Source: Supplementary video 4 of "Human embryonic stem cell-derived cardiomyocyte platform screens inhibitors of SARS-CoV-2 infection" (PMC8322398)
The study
The authors differentiate H9 human embryonic stem cells into cardiomyocytes, expose them in 96-well plates to a GFP-expressing, HIV-1 based lentivirus carrying the SARS-CoV-2 spike protein, and test compounds aimed at host proteins thought to be used in viral entry.

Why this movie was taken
It belongs to a set of five brightfield movies comparing cultures given different volumes of spike-pseudotyped virus (25, 50 or 100 µL), a control virus, or no virus. This one is the control-virus culture, treated with 100 µL of lentivirus pseudotyped with VSV-G, the vesicular stomatitis virus envelope protein, instead of spike. Before infection, differentiated cultures are kept until they beat robustly. It is a single brightfield view with no fluorescent channel, so the virus's GFP reporter is not shown; colours are only those of the transmitted light image. No compound treatment is mentioned. Frame interval, time since infection and scale are not stated, and no clock or scale bar is visible in the two frames supplied.

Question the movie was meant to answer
What contractile activity, if any, do the cardiomyocytes show after exposure to the control virus, and how does it compare with the other cultures?

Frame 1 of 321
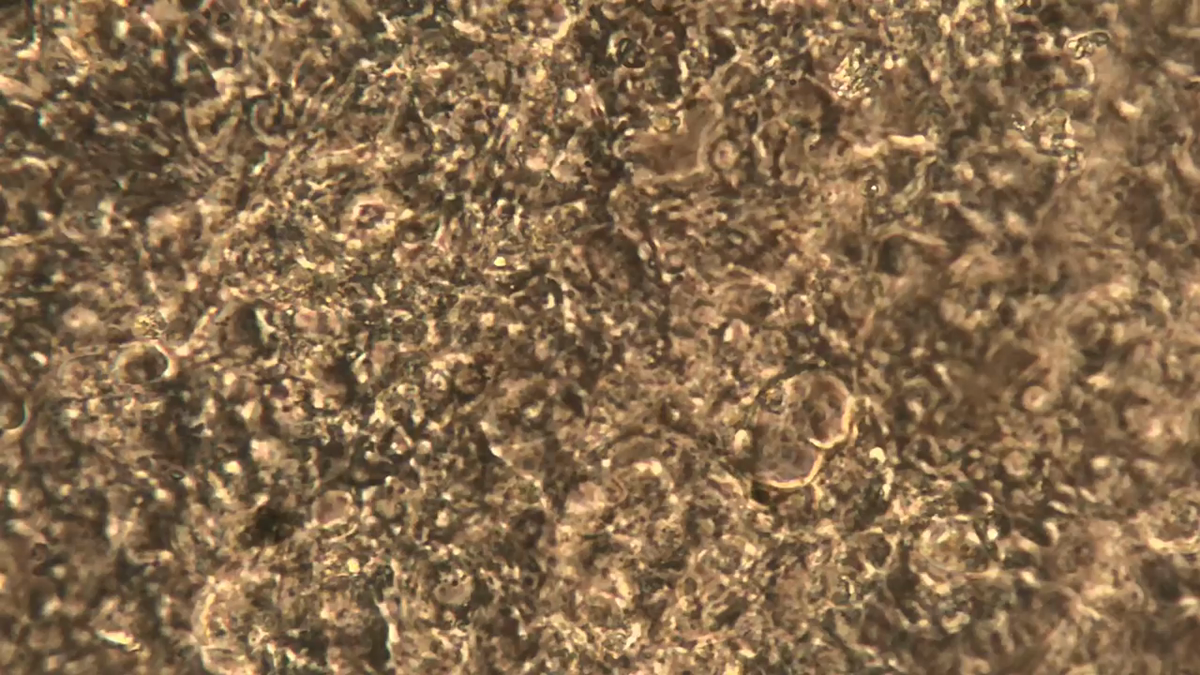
These human heart muscle cells, derived from embryonic stem cells, form a dense, coupled sheet that normally beats on its own. In cardiomyocytes generally, each action potential opens L-type calcium channels, the entering calcium releases more from the sarcoplasmic reticulum, and sarcomeres shorten; gap junctions pass the excitation on, so neighbours contract nearly together and then relax as calcium is pumped away. The lentivirus here carries VSV-G, which is known to enter most cell types through LDL-receptor family proteins and to fuse in acidified endosomes, whereas spike uses ACE2 and host proteases. This culture therefore asks whether exposure to a lentiviral particle, without spike, leaves beating intact.

The tissue is still a continuous, crowded and probably multilayered mat, with no broad cell-free gaps to suggest wholesale detachment. Refractile cell borders and granules make the contrast, so individual cells and sarcomeres cannot be resolved. A few smooth-rimmed round bodies, including a lobed pair, are embedded in the mat; they may be vacuoles, blebs or rounded, stressed cells, and cannot be assigned to the virus, since long-differentiated cultures often contain such debris. One still cannot show whether the sheet is contracting or resting; the rimmed bodies will serve as landmarks for any pull.

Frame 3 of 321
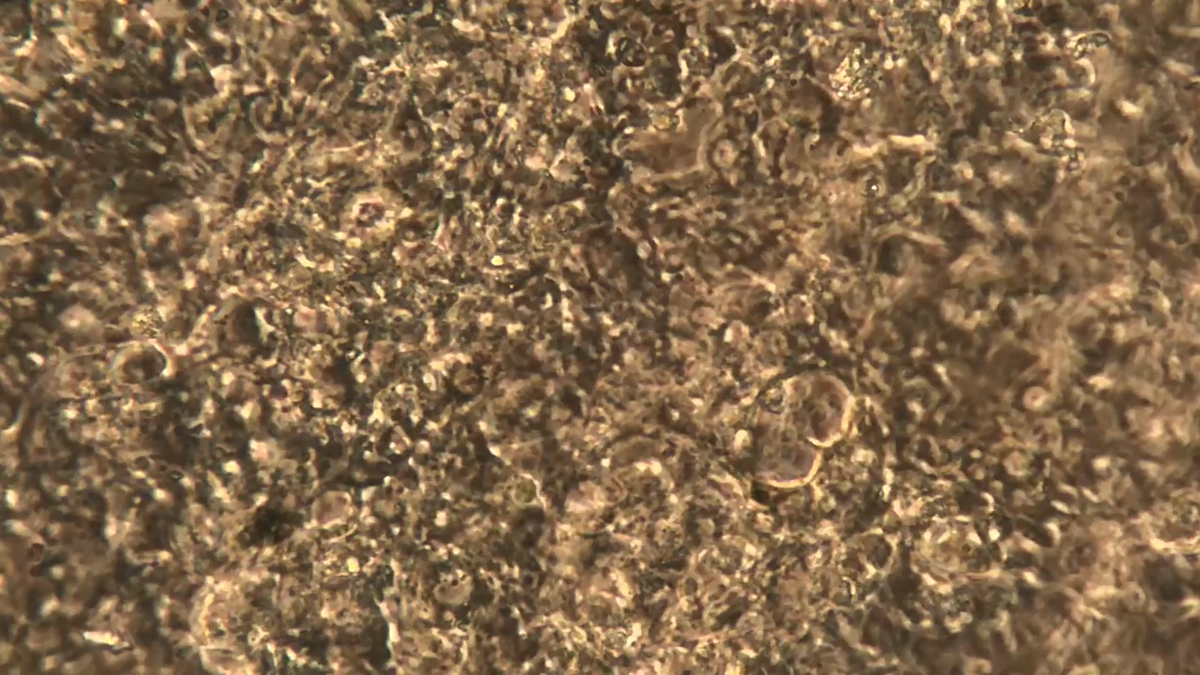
The heart-cell sheet is starting a coordinated pull that fits the opening of a contraction. The tissue is almost still between the first two frames. By the current frame the left-hand patch has moved toward the left margin by about a twentieth of the rimmed body's width. The centre of the sheet has moved the same way by roughly half as much, the lobed pair by less again, and the far right barely at all.

That gradient argues against drift, which would carry all the cells equally. It fits myocytes shortening toward or beyond the left margin and drawing attached tissue after them, or a stretched area being released. In cardiomyocytes generally, shortening follows within a fraction of a second of calcium release, so a movement beginning from one frame to the next is plausible for muscle. Direction alone cannot separate active cells from neighbours being tugged. A return of these same cells, followed by repetition, would establish rhythmic contraction. The sheet remains continuous, and nothing here shows an effect of VSV-G virus.

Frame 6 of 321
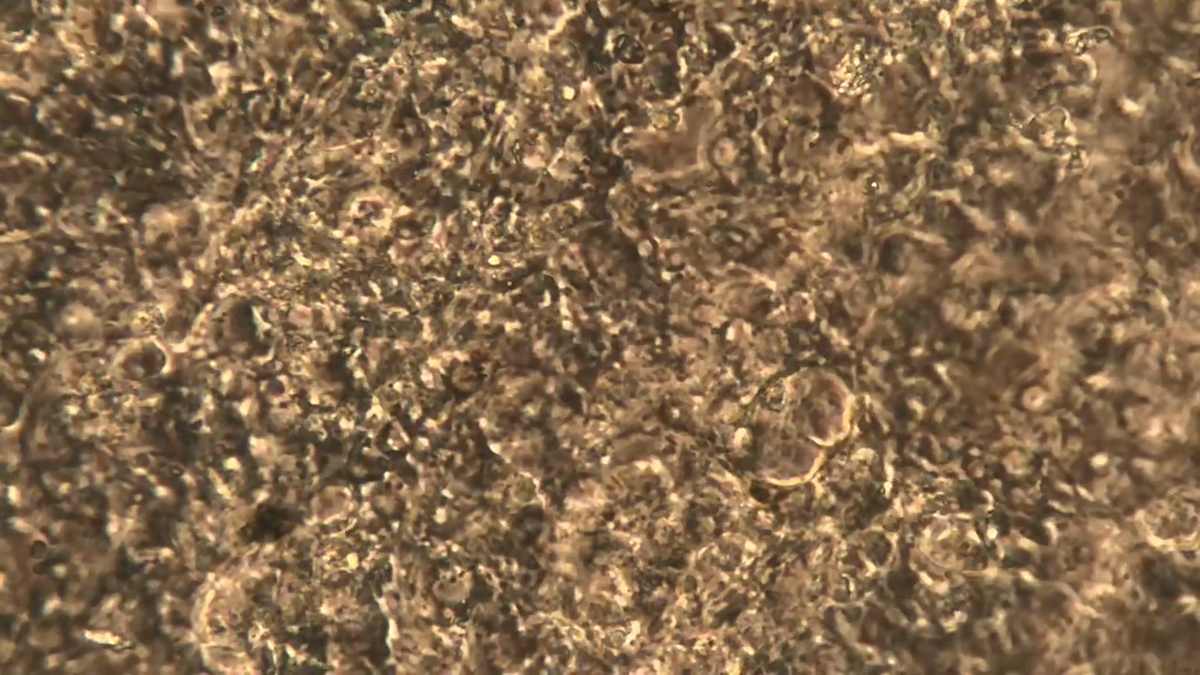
The heart-cell sheet completes the outward stroke of a probable beat and begins to recoil. Nearly all the remaining movement toward the left margin comes in one frame step, to frame 4, where the rimmed body stands about a tenth of its own width from where it started. The patch then hesitates for a frame and by the current frame has come roughly halfway back. The lobed pair makes the same excursion at a little under half the size, and the far right hardly moves, so the pull reaches most of the sheet and weakens with distance from the upper left.

A fast stroke and a slower return is the usual shape of a twitch: calcium release recruits many cross-bridges almost at once, whereas relaxation waits for calcium to be pumped away. In 13 isolated human stem-cell-derived cardiomyocytes, relaxation took longer than contraction in every cell [PMC3984432]. The outward stroke is therefore probably the contraction. The tissue in view is mostly pulled slightly apart at its peak, so much of the shortening may lie outside the field, although tissue rising through focus could add to that spread. One stroke is not yet a rhythm.

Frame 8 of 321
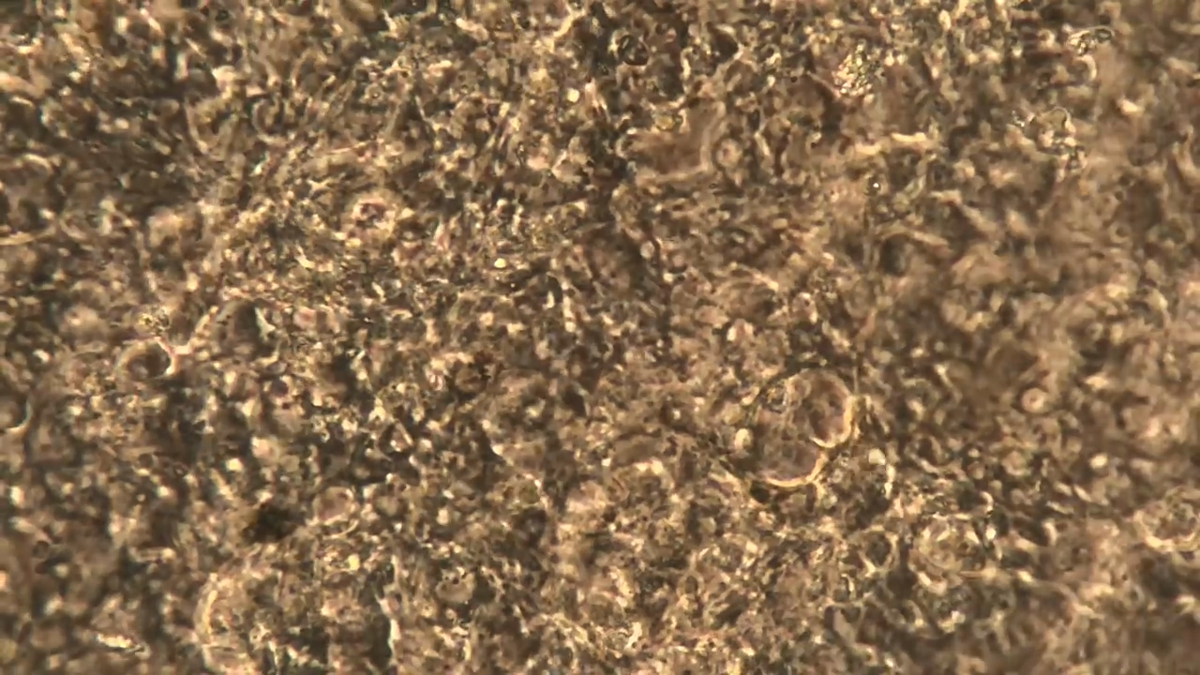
The heart-cell sheet is relaxing: the left-hand patch finishes most of its return toward the middle of the culture and comes close to the position it held in the first frames. The rimmed round body and the bright strand attached to it move most, the pale cell and the cell with the dark centre follow by less, and the lobed pair drifts back by a smaller amount in the same direction. This graded recovery fits tissue strained from one side, then released.

Because the starting position is known, the return is better read as relaxation than as a new shortening. It has taken about four frames against one or two for the outward stroke, as expected if calcium is being pumped back into the sarcoplasmic reticulum while stretched neighbours recoil. One out-and-back cycle of this form is a probable beat; repetition is still needed to call it rhythmic, and a VSV-G effect cannot be judged.

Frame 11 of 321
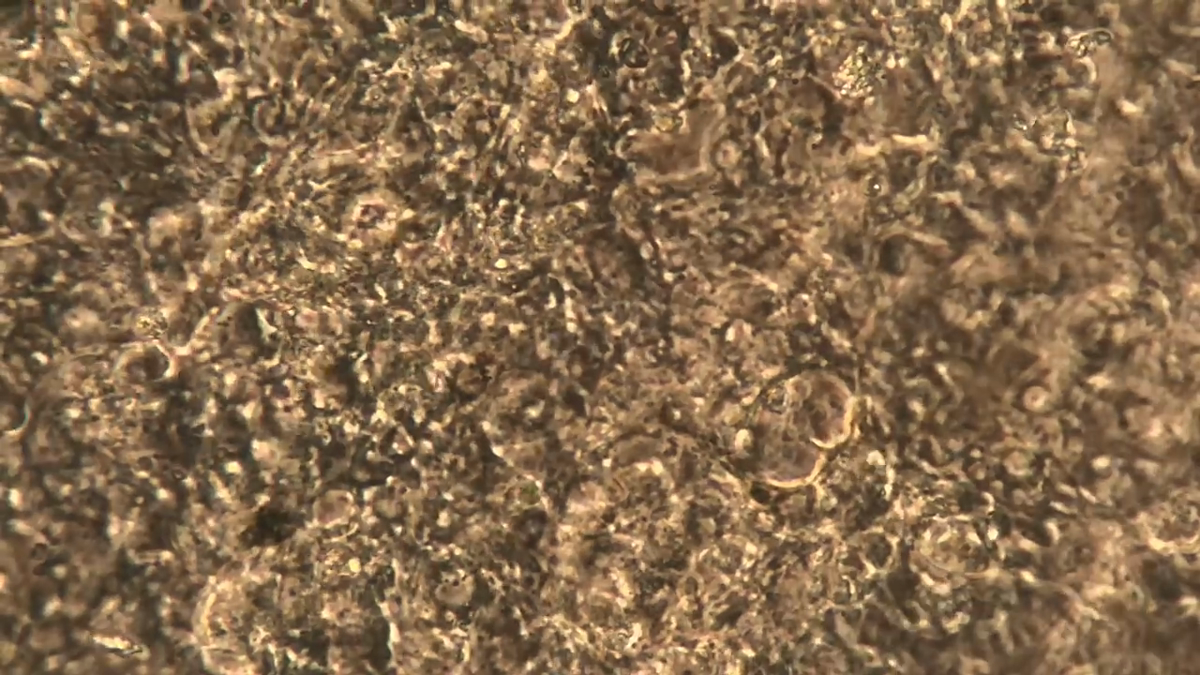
The heart-cell sheet is at rest between beats. The left-hand patch has finished its return and settles near the place it occupied before the outward stroke, with only a very slight creep back toward the margin by the current frame. The strand attached to the rimmed body, the pale cell and the cell with the dark centre change by little more than the flicker between frames, and the lobed pair, which had followed the stroke at smaller size, is quiet too.

A pause in the position the cells started from fits diastole: calcium is largely cleared from the cytosol, cross-bridges have let go and elastic recoil has ended, while pacemaker currents would be bringing the membrane back toward threshold. A hold at peak shortening is less likely, because the peak was already passed several frames ago. A pause this short says nothing about VSV-G virus; a second cycle is still needed to show rhythm.

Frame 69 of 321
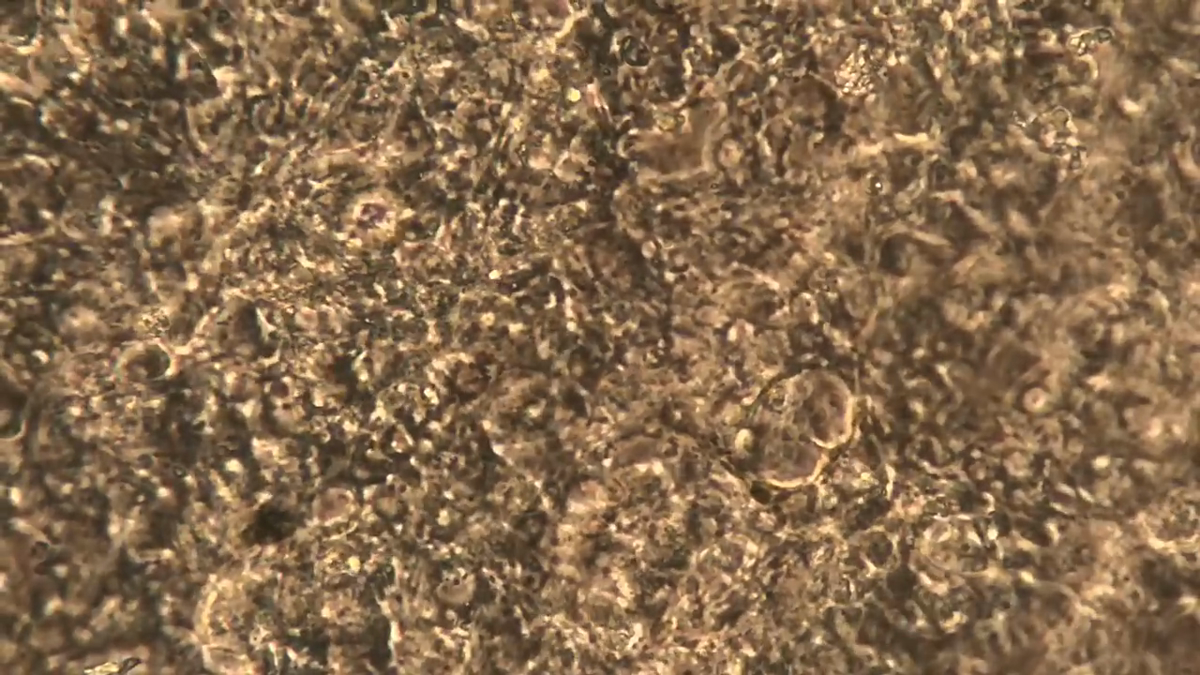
The heart-cell sheet is now beating rhythmically: six further contractions have occurred since the last note, one every ten frames, all of similar size. In the latest, the left-hand patch jumps toward the margin in about two frames, comes back over about four and then waits near its earlier position. That repeated form is what spontaneous excitation, calcium release, shortening and calcium reuptake produce, and it excludes a one-off shift or focus flicker.

The cells dwell longest inward, so the inward position is rest and the brief outward excursion is probably the contraction. The lobed pair takes part in every beat, moving a little under half as far as the rimmed body, so the pull is graded across the sheet and not confined to the left. Myocytes beyond the left margin may supply much of it.

Two refractile bodies behave differently: one beside the lobed pair and one near the lower left edge slide slowly past the tissue over many beats, so they are probably loose debris or rounded cells lying on the sheet. The sheet itself keeps its cell arrangement. Contractility persists after VSV-G exposure, but this culture alone cannot show whether it is reduced.

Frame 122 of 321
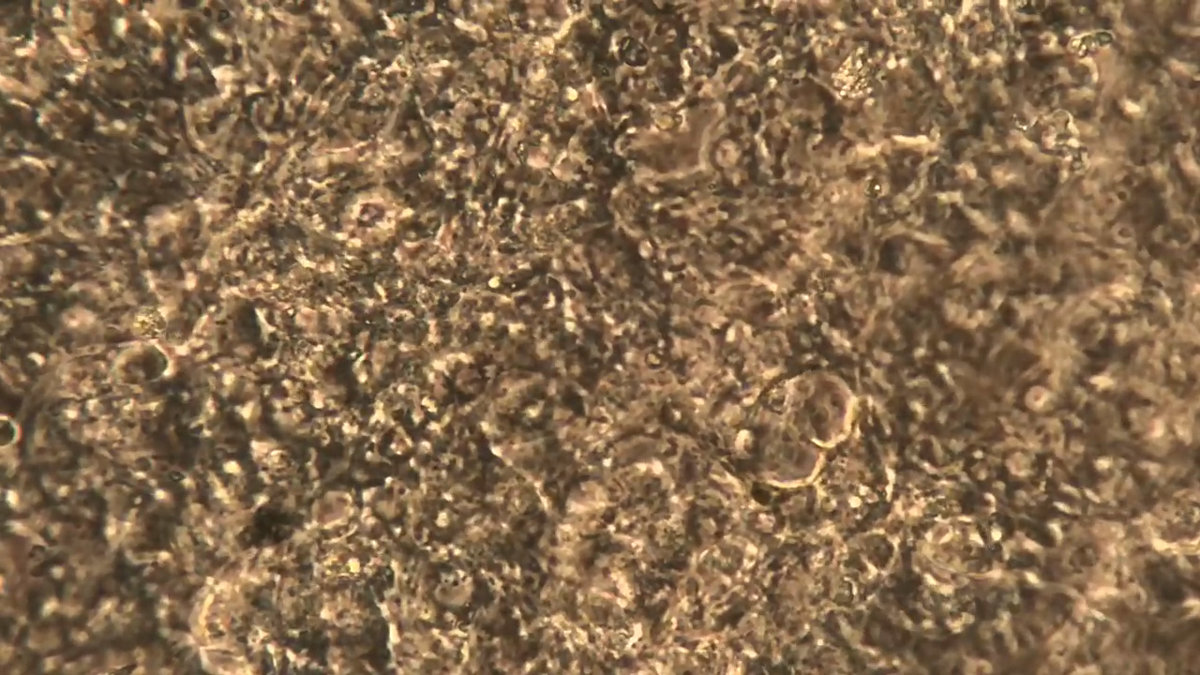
The heart-cell sheet is still contracting rhythmically, with five more beats since the last note and no visible decline. The cycle is ten frames, as before, which fits regular excitation from myocytes with pacemaker activity. Without a frame interval this gives no beat rate. The current frame catches the tissue just starting to creep outward before the next fast stroke.

In each cycle the outward excursion occupies only about a third of the time, so the inward position remains the resting one. The lobed pair follows every stroke at a little under half the size, in step with the left-hand patch to within the frame spacing. That near-simultaneity fits either excitation spreading quickly through gap junctions or passive tugging on quiet tissue; brightfield cannot separate them.

The sheet keeps its continuity and cell arrangement. The round body at the left margin has shifted and now shows a compact, sharp rim, and the refractile body at the lower left edge has almost slid out of view. Both are probably loosely attached and nudged by the beating or by fluid. Exposure to VSV-G virus has not abolished beating here; any weakening needs comparison with the no-virus culture.

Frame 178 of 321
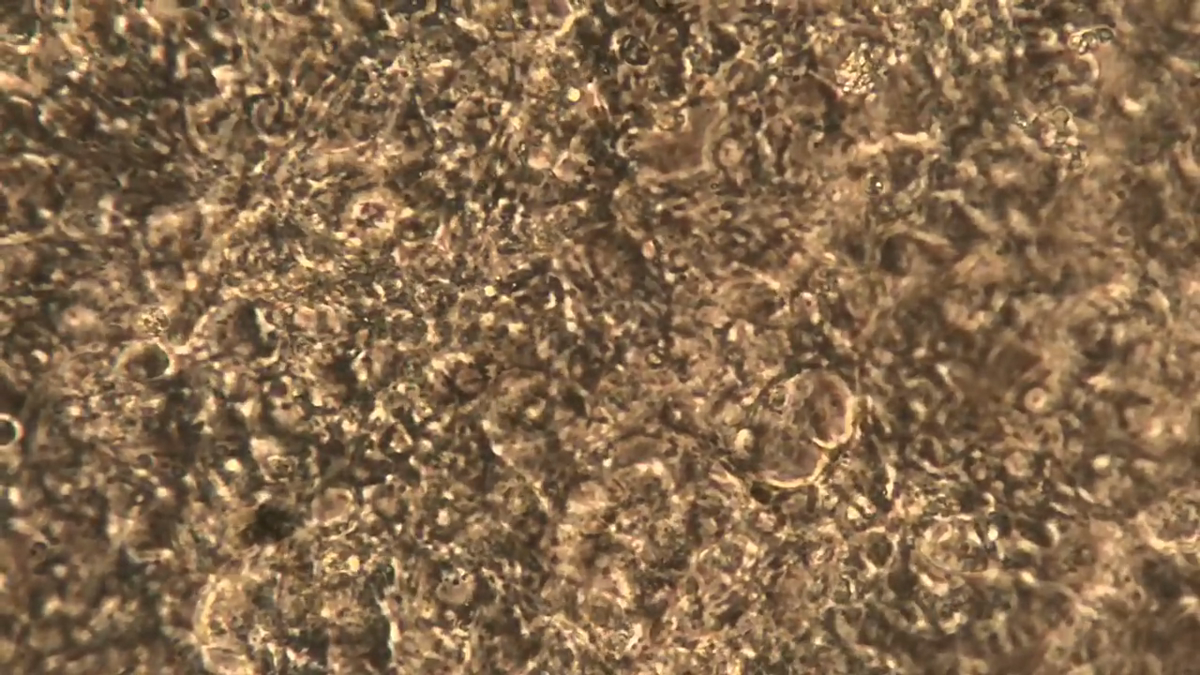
The heart-cell sheet keeps the same rhythm through six more contractions, still ten frames apart, so the pacemaker mechanism is stable. The rimmed body, its granule cluster and the cell with the dark centre shift together toward the margin, return, and at the current frame are back at rest, before the next stroke. Human stem-cell-derived cardiomyocytes commonly have little of the inward rectifier current that holds a resting membrane steady [PMC4315032], and funny current and sodium-calcium exchange are measured in embryonic-stem-cell-derived ones [PMC3477113]; such currents can bring the membrane back to threshold. That probably drives the repetition, though no electrical signal is seen here.

The patch returns each time without tearing, so its attachments tolerate the repeated load. Movement fades toward the far right, but the lobed pair still moves with every beat, so the mechanical effect of contraction spans most of the sheet. Whether cells on that side shorten themselves or are only pulled is not shown. VSV-G exposure remains compatible with sustained contractility.

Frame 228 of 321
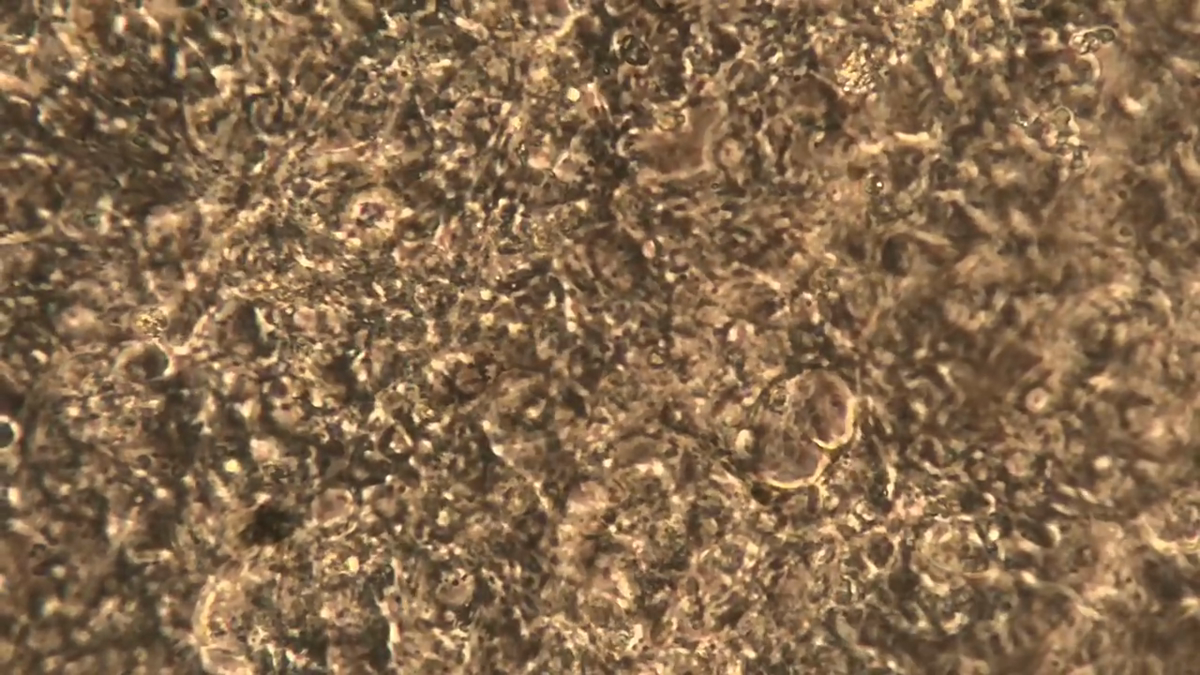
The heart-cell sheet keeps beating at the same pace, with five more contractions ten frames apart and no slowing. In the latest, the rimmed body, its granule cluster and the cell with the dark centre move toward the margin over about two or three frames, most of it in one step, then return over about four to where they began, and the current frame finds them at rest.

This quick outward move and slower return repeats beat after beat, which favours outward shortening followed by relaxation, the latter set by calcium reuptake and elastic recoil. The unchanged size of the stroke suggests that calcium stores refill fully between beats, although calcium itself is not seen.

The sheet keeps its cell arrangement. The lobed pair makes its smaller excursion with each stroke, so the beat is graded across the tissue. The rimmed body's softer outline could be slight focus change and is not evidence of injury. The VSV-G-exposed culture therefore sustains beating without visible tissue loss; whether its strength is normal needs the companion cultures.

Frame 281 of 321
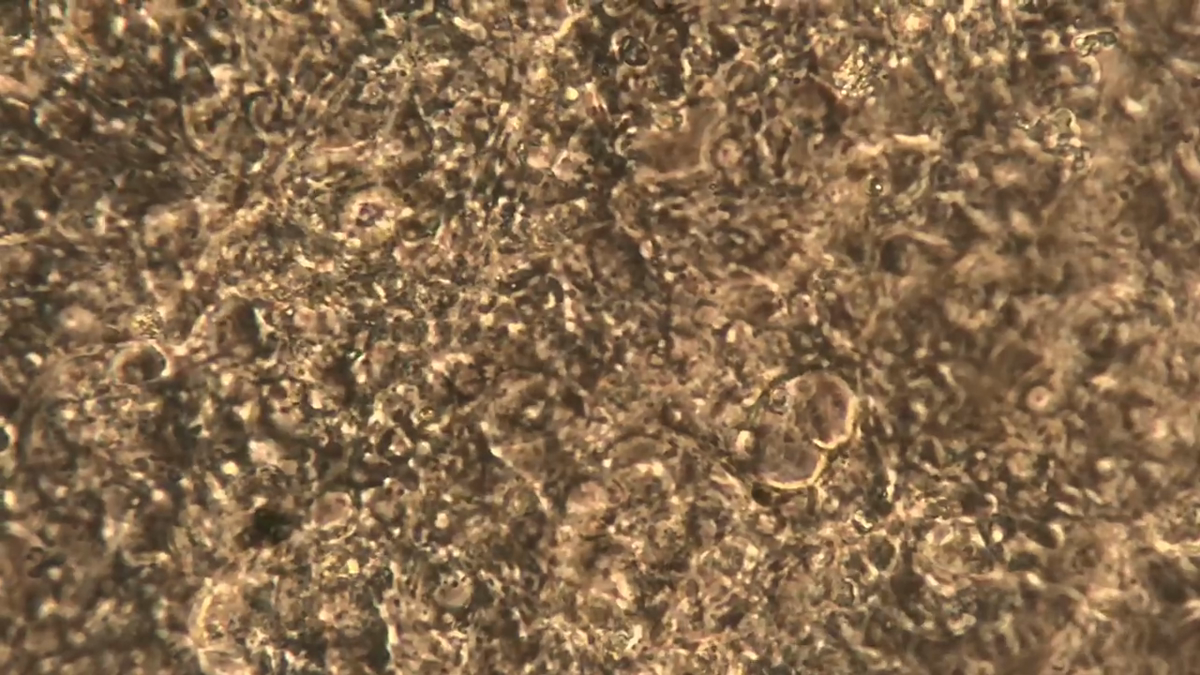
The heart-cell sheet is still beating every ten frames, with five more contractions since the last note, so the pacemaker activity and calcium cycling behind it have held up through many beats. In the latest cycle the rimmed body, its granule cluster and the cell with the dark centre reach the margin side, come most of the way back within about three frames, pause near the inward position, then start outward again.

The return is prompt but still slower than the outward stroke, whose main step takes a single frame, so the outward phase remains the probable contraction. The current displacement of the patch is the slow beginning of the next stroke, which in this tissue precedes the fast step by a frame or two; it may be early shortening elsewhere taking up slack.

The displacement is not lasting stretch, because the same cells had just returned to rest. The lobed pair follows the beat at smaller size, and the sheet shows no new gaps or rounding. VSV-G exposure remains compatible with stable beating and intact attachments.

